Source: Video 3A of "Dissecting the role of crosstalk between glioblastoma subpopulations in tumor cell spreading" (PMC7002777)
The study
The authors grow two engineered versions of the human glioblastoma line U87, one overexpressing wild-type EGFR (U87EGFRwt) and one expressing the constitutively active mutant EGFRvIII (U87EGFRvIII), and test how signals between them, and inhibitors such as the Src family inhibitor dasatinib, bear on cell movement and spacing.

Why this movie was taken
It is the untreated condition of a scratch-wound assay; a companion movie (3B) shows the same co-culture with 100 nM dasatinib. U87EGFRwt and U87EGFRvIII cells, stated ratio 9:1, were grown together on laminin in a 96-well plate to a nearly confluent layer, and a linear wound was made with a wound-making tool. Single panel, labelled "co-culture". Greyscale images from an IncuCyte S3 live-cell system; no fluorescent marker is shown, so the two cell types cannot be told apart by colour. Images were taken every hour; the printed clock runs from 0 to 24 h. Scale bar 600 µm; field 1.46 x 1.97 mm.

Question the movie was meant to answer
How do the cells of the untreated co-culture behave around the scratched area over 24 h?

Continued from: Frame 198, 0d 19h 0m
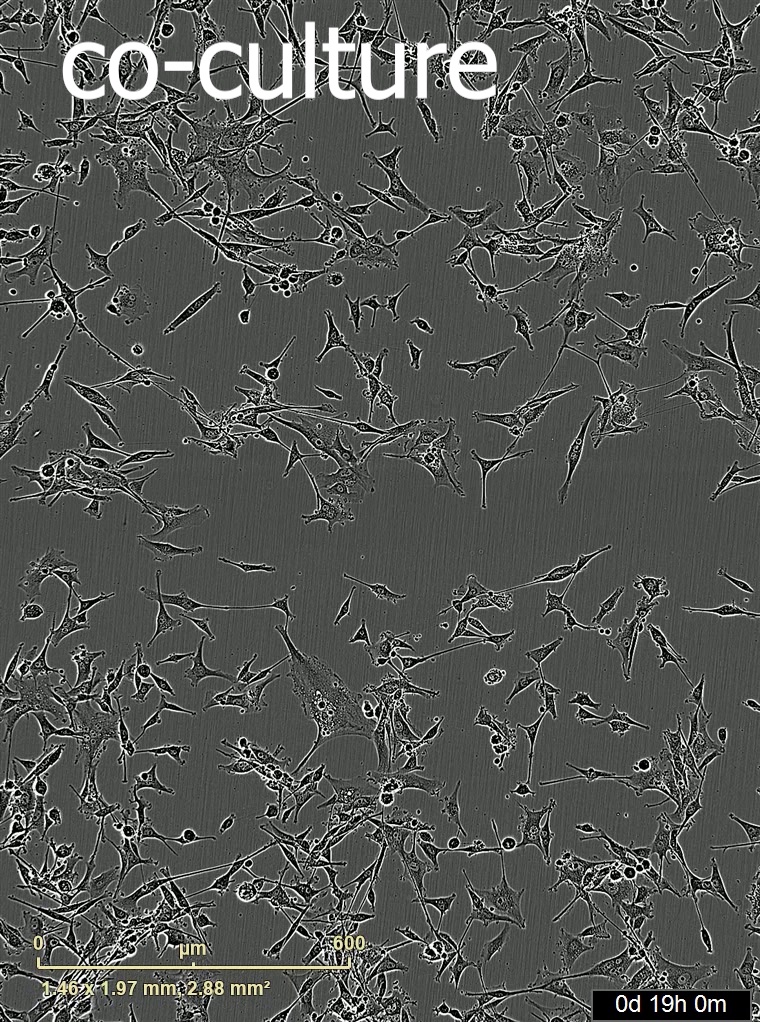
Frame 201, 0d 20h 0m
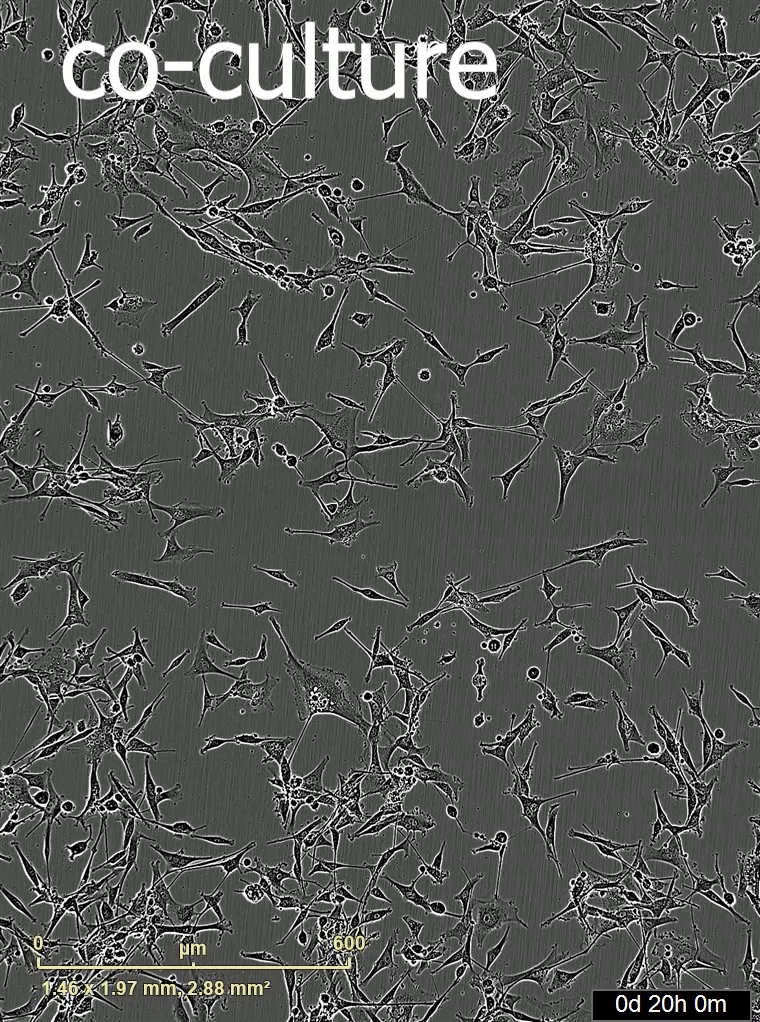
The small upper group seen at 19 h does not become a stable invading front. Its binucleate leading cell probably keeps its place but changes shape, from stellate to drawn out along the edge, as its body moves about 45 µm, partly back toward the gap. The cells behind, which had filled in with broad lamellae, separate into smaller clusters with bare laminin between them. Shared protrusion is apparently too short-lived, and adhesion between cells too weak, to keep them advancing together.

At the lower margin, the tethered spindle cell shifts again, mostly sideways, without breaking its thin link. Elsewhere, the very long process joining two cells is gone; an elongated cell and a separate spindle now lie there, probably after the process detached and recoiled.

The lower giant cell now shows modest forward movement: its gap-facing tip and vesicle-rich centre each advance about 20–30 µm, while its rear edge draws in by roughly 40 µm and its trailing arm thins. Rear release probably lets actomyosin pull the body forward. The closest points of the fronts are still about 40 µm apart.

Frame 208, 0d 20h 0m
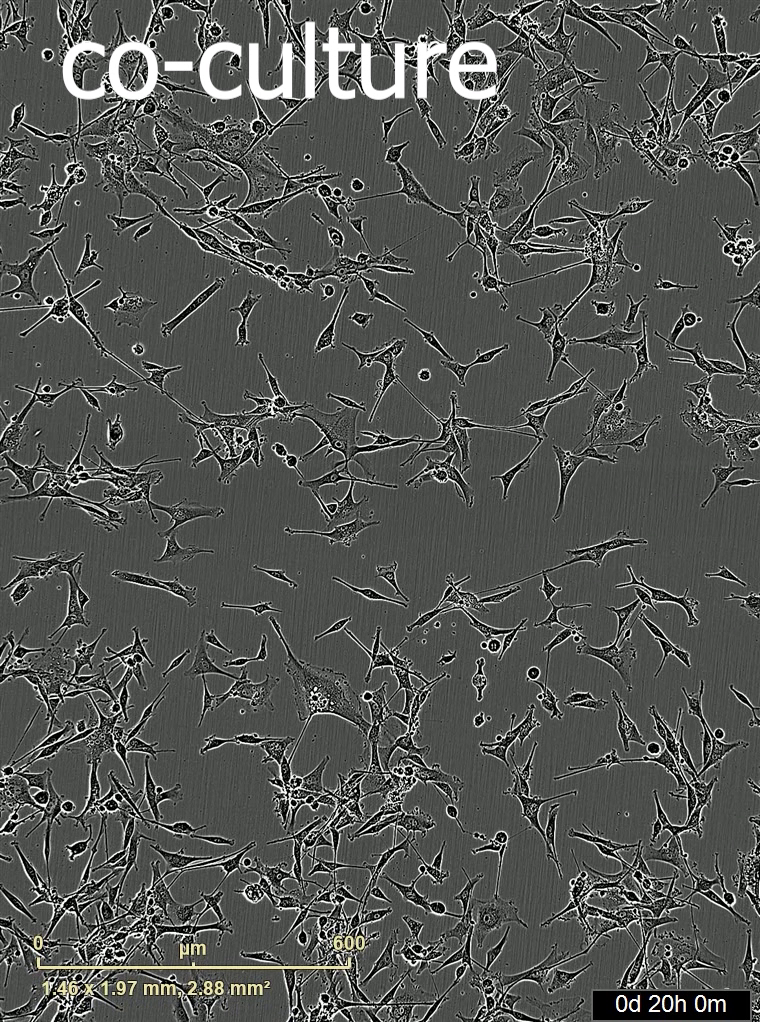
The cells show no change here because no biological time has passed: the clock still reads 20 h, and every cell body, process and tether keeps the same shape and position. This is the same hourly time point held on screen, so the stillness is not a pause in migration and says nothing about adhesion, protrusion or signalling.

The 20 h state therefore stands as described. The two populations together have narrowed the wound to a few tens of µm at its closest points without closing it as a sheet. Single spindle and stellate cells lie at both fronts, many along the edge rather than across it, with bare laminin behind them. Whether the lower giant cell's small forward shift and the tethered spindle cell's thin link persist can only be judged at the next hourly image.

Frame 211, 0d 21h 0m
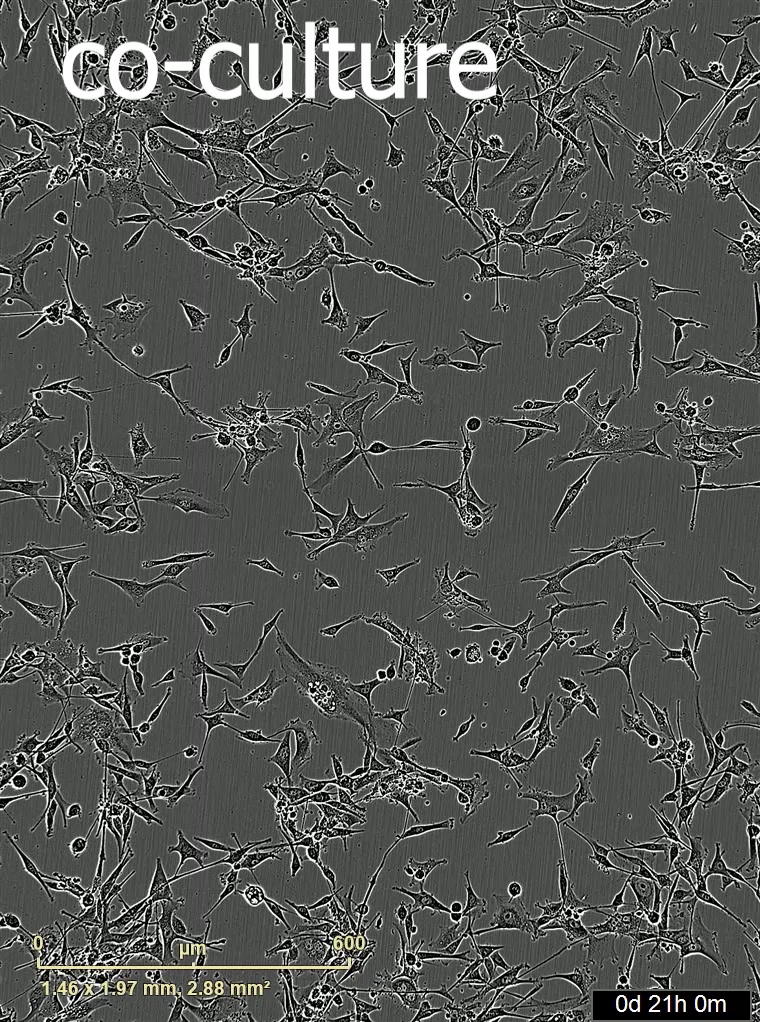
The two fronts make another probable contact through single cells, at a new place. The upper-margin cell lying ahead of its neighbours stretches along the gap and moves a few tens of µm toward a lower spindle cell, which takes on a broader, three-pointed shape; by 21 h they appear to touch. Elsewhere most of the wound remains open.

Just behind the lower front, a cell divides: round at 20 h, with two parallel bands across its middle as expected of aligned or separating chromosomes, it is replaced by two apposed cells by 21 h. Proliferation therefore adds cells beside the wound.

Upper-margin cells regather around the binucleate cell where the small front dispersed at 20 h, with a thin chain behind, so that loss was temporary. Nearby, a compact group ends up about 60 µm farther into the gap, trailing a long process, although its cells cannot be matched with certainty. Temporary linking and release, rather than lasting cohesion, best fits these changes.

The lower spindle cell's tether is gone, and it now links with neighbours on its other side. The lower giant cell loses a thin trailing process, yet its tip falls back about 20 µm while its vesicle-rich centre holds. Releasing one rear attachment was therefore not enough for sustained movement, perhaps because its broad rear still adheres.

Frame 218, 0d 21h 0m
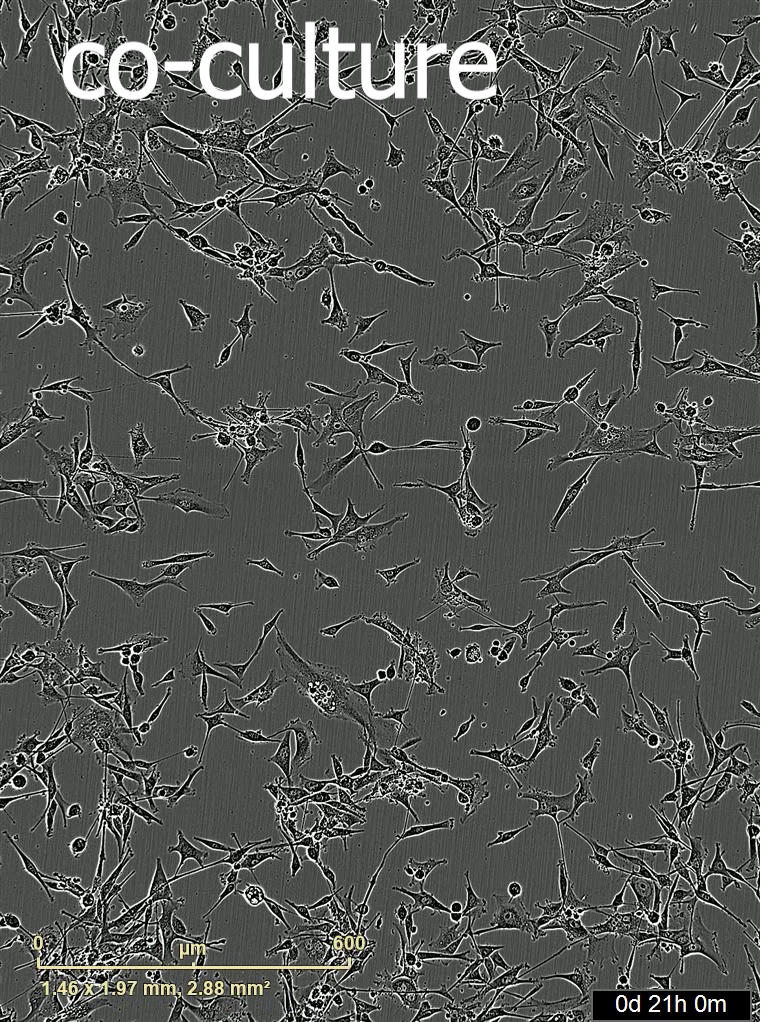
The cells show no change, because the clock still reads 21 h and this is the same hourly image held on screen. Every cell body, process and link stays in place, so the stillness says nothing about whether migration has slowed.

The held image does refine the 21 h reading of contact between the fronts. A short slender cell lies against the elongated cell at the upper front, and its tail reaches toward the three-pointed lower cell, so any bridge probably runs through this third cell rather than directly between the two. Touching outlines also cannot show that adhesions have formed between them. Elsewhere, bare laminin still separates the fronts, with scattered spindle cells between them. The next hourly image must show whether this link lasts or breaks, as most earlier ones did.

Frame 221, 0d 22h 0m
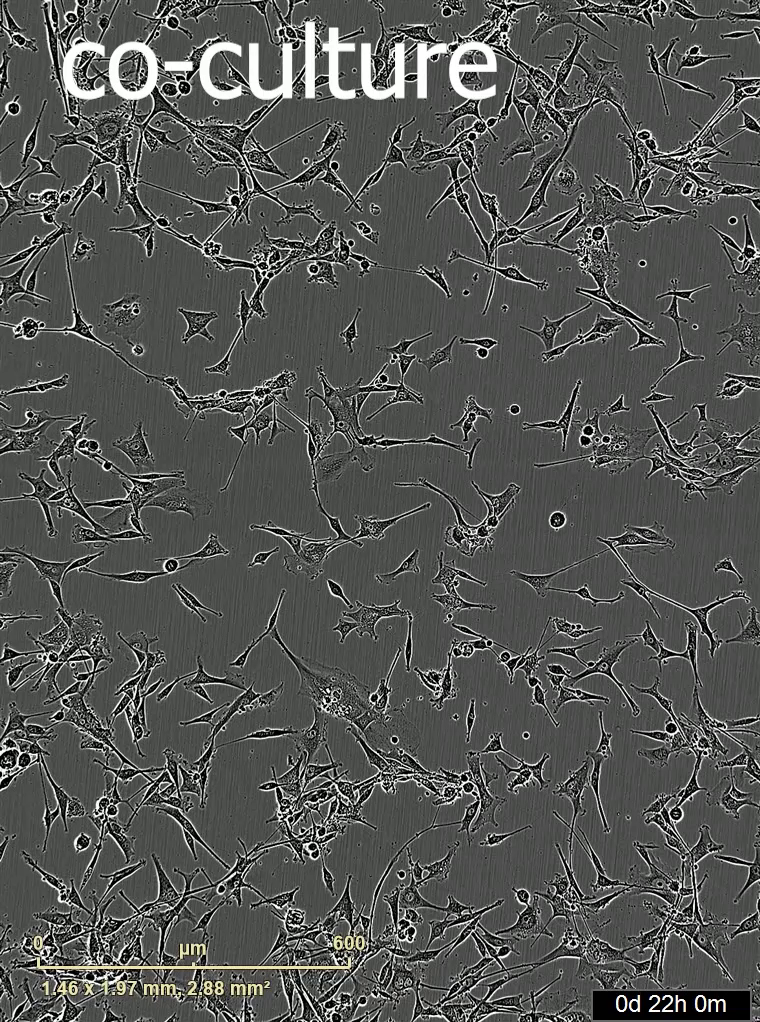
The link between the fronts persists but changes form, because the short cell that lay between them has rounded up. A narrow pale band crosses its middle, as expected of chromosomes lined up in mitosis. The upper elongated cell has slid roughly 60 µm along the wound and trails a thin process to this round cell, while a lower cell stretches along the edge beneath it. No wave of cells follows, so this is local contact rather than closure.

The compact upper-margin clump draws out into a narrow strand along the wound edge, with a few cells peeling off below it and one sending a long process into the gap. Its taut links to a Y-shaped cell behind suggest that contractile pull realigns it. Farther back, two isolated cells barely move but become joined to the strand behind by cells stretching toward them, while a neighbour spreads in place into a four-pointed shape. Free space alone therefore does not ensure migration.

A long spindle cell at the upper front is replaced by a round one near its former leading end, probably by rounding up for mitosis or detaching. The lower giant cell's tip meets a spindle cell, but its vesicle-rich centre still does not advance.

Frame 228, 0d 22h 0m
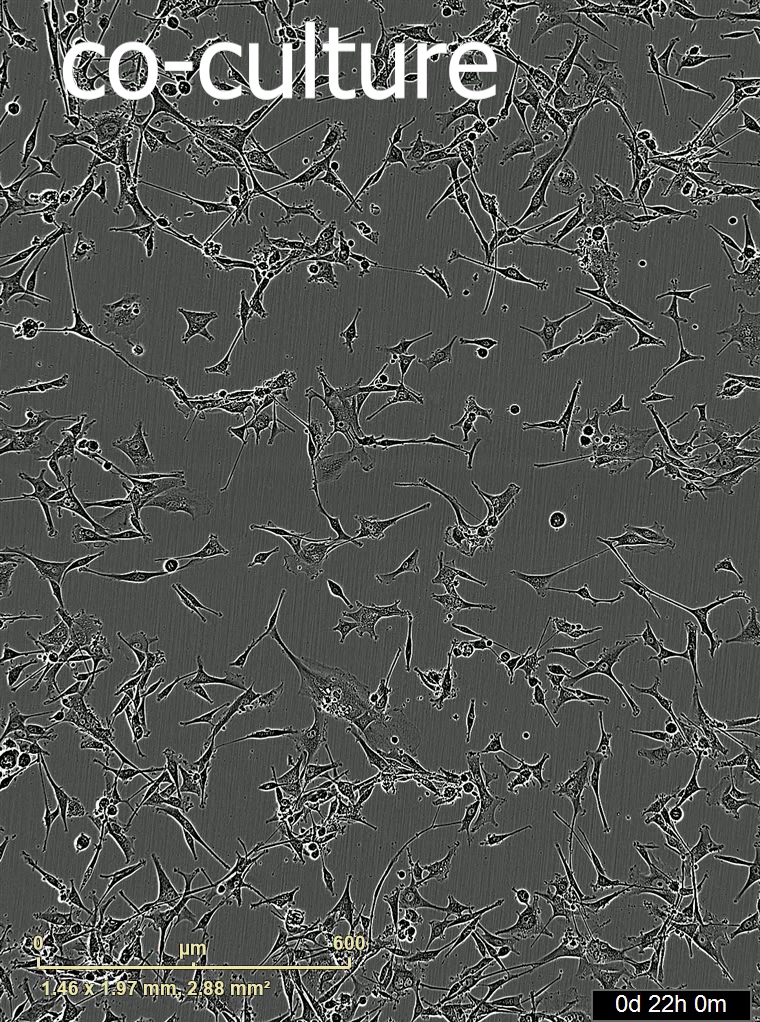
The cells show no change because the clock still reads 22 h. This is the same hourly image held on screen, so the stillness says nothing about whether migration, adhesion or signalling has slowed.

The held image does add detail on the round cell that replaced the long spindle at the upper front. It stands alone on bare laminin, smooth and bright-rimmed, and a faint thin line with small dots appears to run from it away from the gap. This could be a retraction fibre, left where the cell withdrew its body while some attachments held. In other adherent cells, such fibres anchor a rounded mitotic cell and guide its re-spreading, so division is plausible. A cell that is detaching or dying can leave similar remnants, and no chromosomes or cleavage furrow can be made out. Two daughters, one re-spread cell or a lost cell at the next hourly image would help to separate these possibilities.

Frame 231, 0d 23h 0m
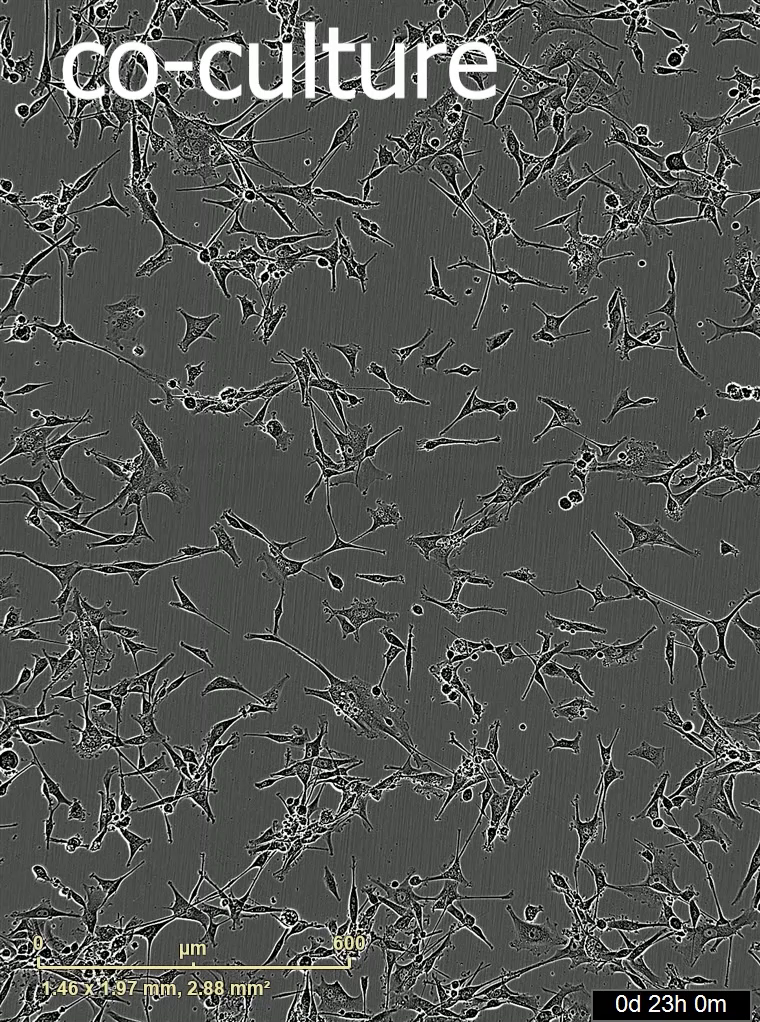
The round cell at the upper front has probably divided: by 23 h, two similar, closely apposed round cells lie about 45 µm from its 22 h position, making mitosis likelier than death. The drift fits weak mitotic attachment, but no furrow was caught and neither cell has re-spread. The round cell between the fronts is also gone; a small spindle cell now lies on the thin chain there, which reaches a spread cell of the upper front, but its daughters cannot be identified. Some of the cells filling the gap may therefore be newborn rather than arrived by migration.

A cell from the upper chain now appears to join the lower giant cell's gap-facing tip, linking the fronts through a living chain. The giant narrows into a spindle, and its vesicle-rich centre shifts roughly 40 µm, mostly along the margin; it is probably held in tension between this link and the cluster behind. Elsewhere, a long straight process from the lower side loses its contact with a pair of cells at the front, which spread separately nearby.

Farther back, a chain's end cell probably breaks off and becomes a small stellate cell while the chain shortens. The wound fills with changing connections, not a sheet.

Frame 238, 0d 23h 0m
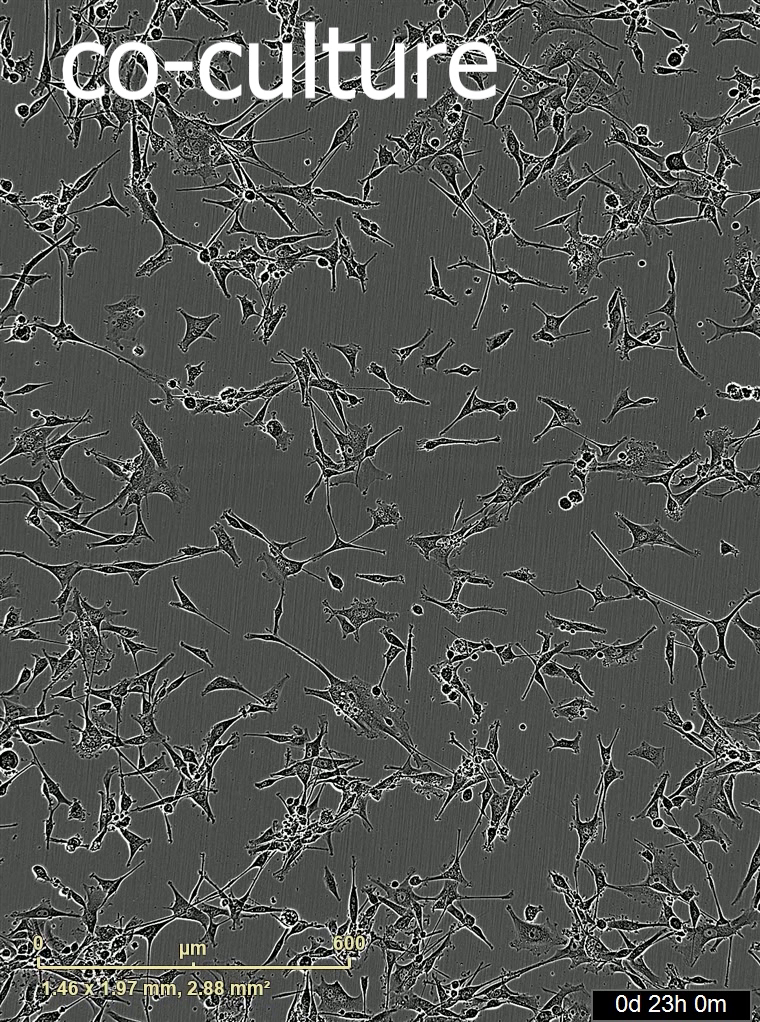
The cells show no change because the clock still reads 23 h. This is the same hourly image held on screen, so neither the chain across the gap nor the apposed round pair has been tested by further time.

The held image does support the idea that the lower giant cell is under tension. Its gap-facing arm is long, straight and narrow and ends where the slender linking cell meets it, while its opposite end tapers into fine processes reaching the cluster behind. Adhesions at both ends, with actomyosin contraction between them, would produce this spindle shape, although a still image cannot measure force or show whether the touching cells adhere to each other. A small dark, elongated body lies within its thin rear part and could be another cell on top of it, so the giant's outline may not belong to one cell alone.

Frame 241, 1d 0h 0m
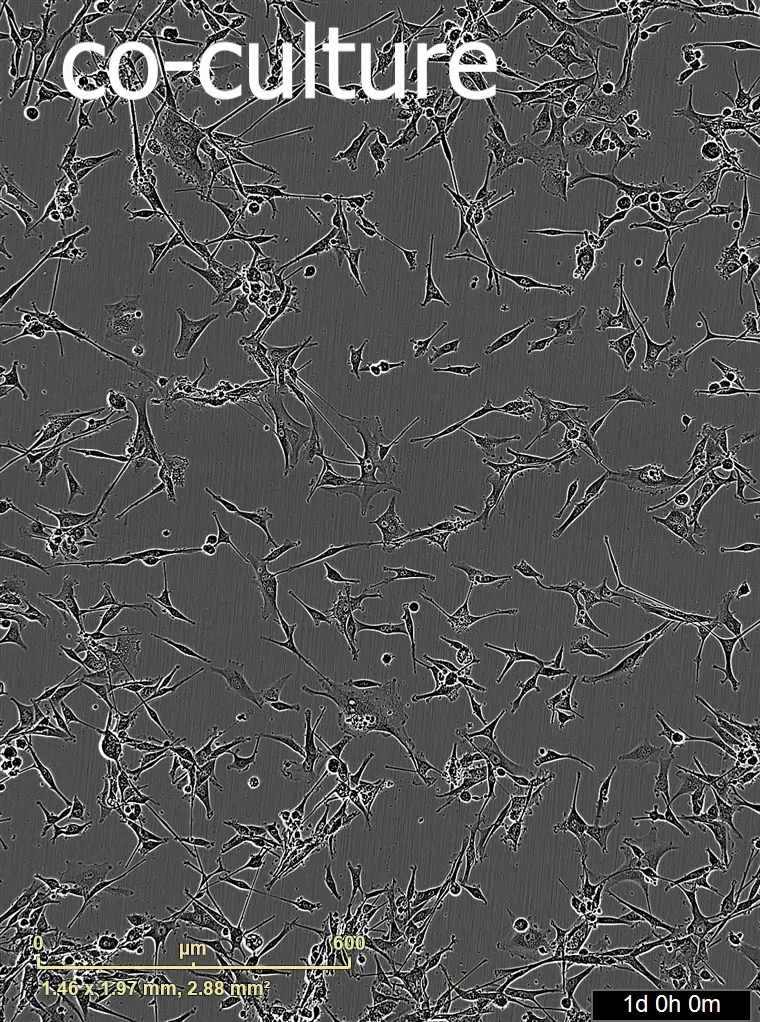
The round pair at the upper front has become two slender spindle cells lying side by side at nearly the same place. Rounding, pairing and re-spreading within about two hours strongly support division: the daughters rebuilt their laminin adhesions, so proliferation adds some cells to the gap.

The chain linking the fronts through the lower giant cell persists. Its broad upper member shifts roughly 40 µm toward the giant, and a small Y-shaped cell now lies between them. Part of the "arm" I assigned to the giant at 23 h was therefore probably this cell. The giant re-spreads into a broad sheet, so its spindle shape was temporary.

Upper-margin strands join one another and the cells behind, again largely along the edge. Deep in the lower population, a spread cell probably contracts into a thick, bright-rimmed body.

After 24 h, this untreated co-culture has populated the wound with a loose, changing network, still separated by bare laminin. Src dependence needs the dasatinib comparison.

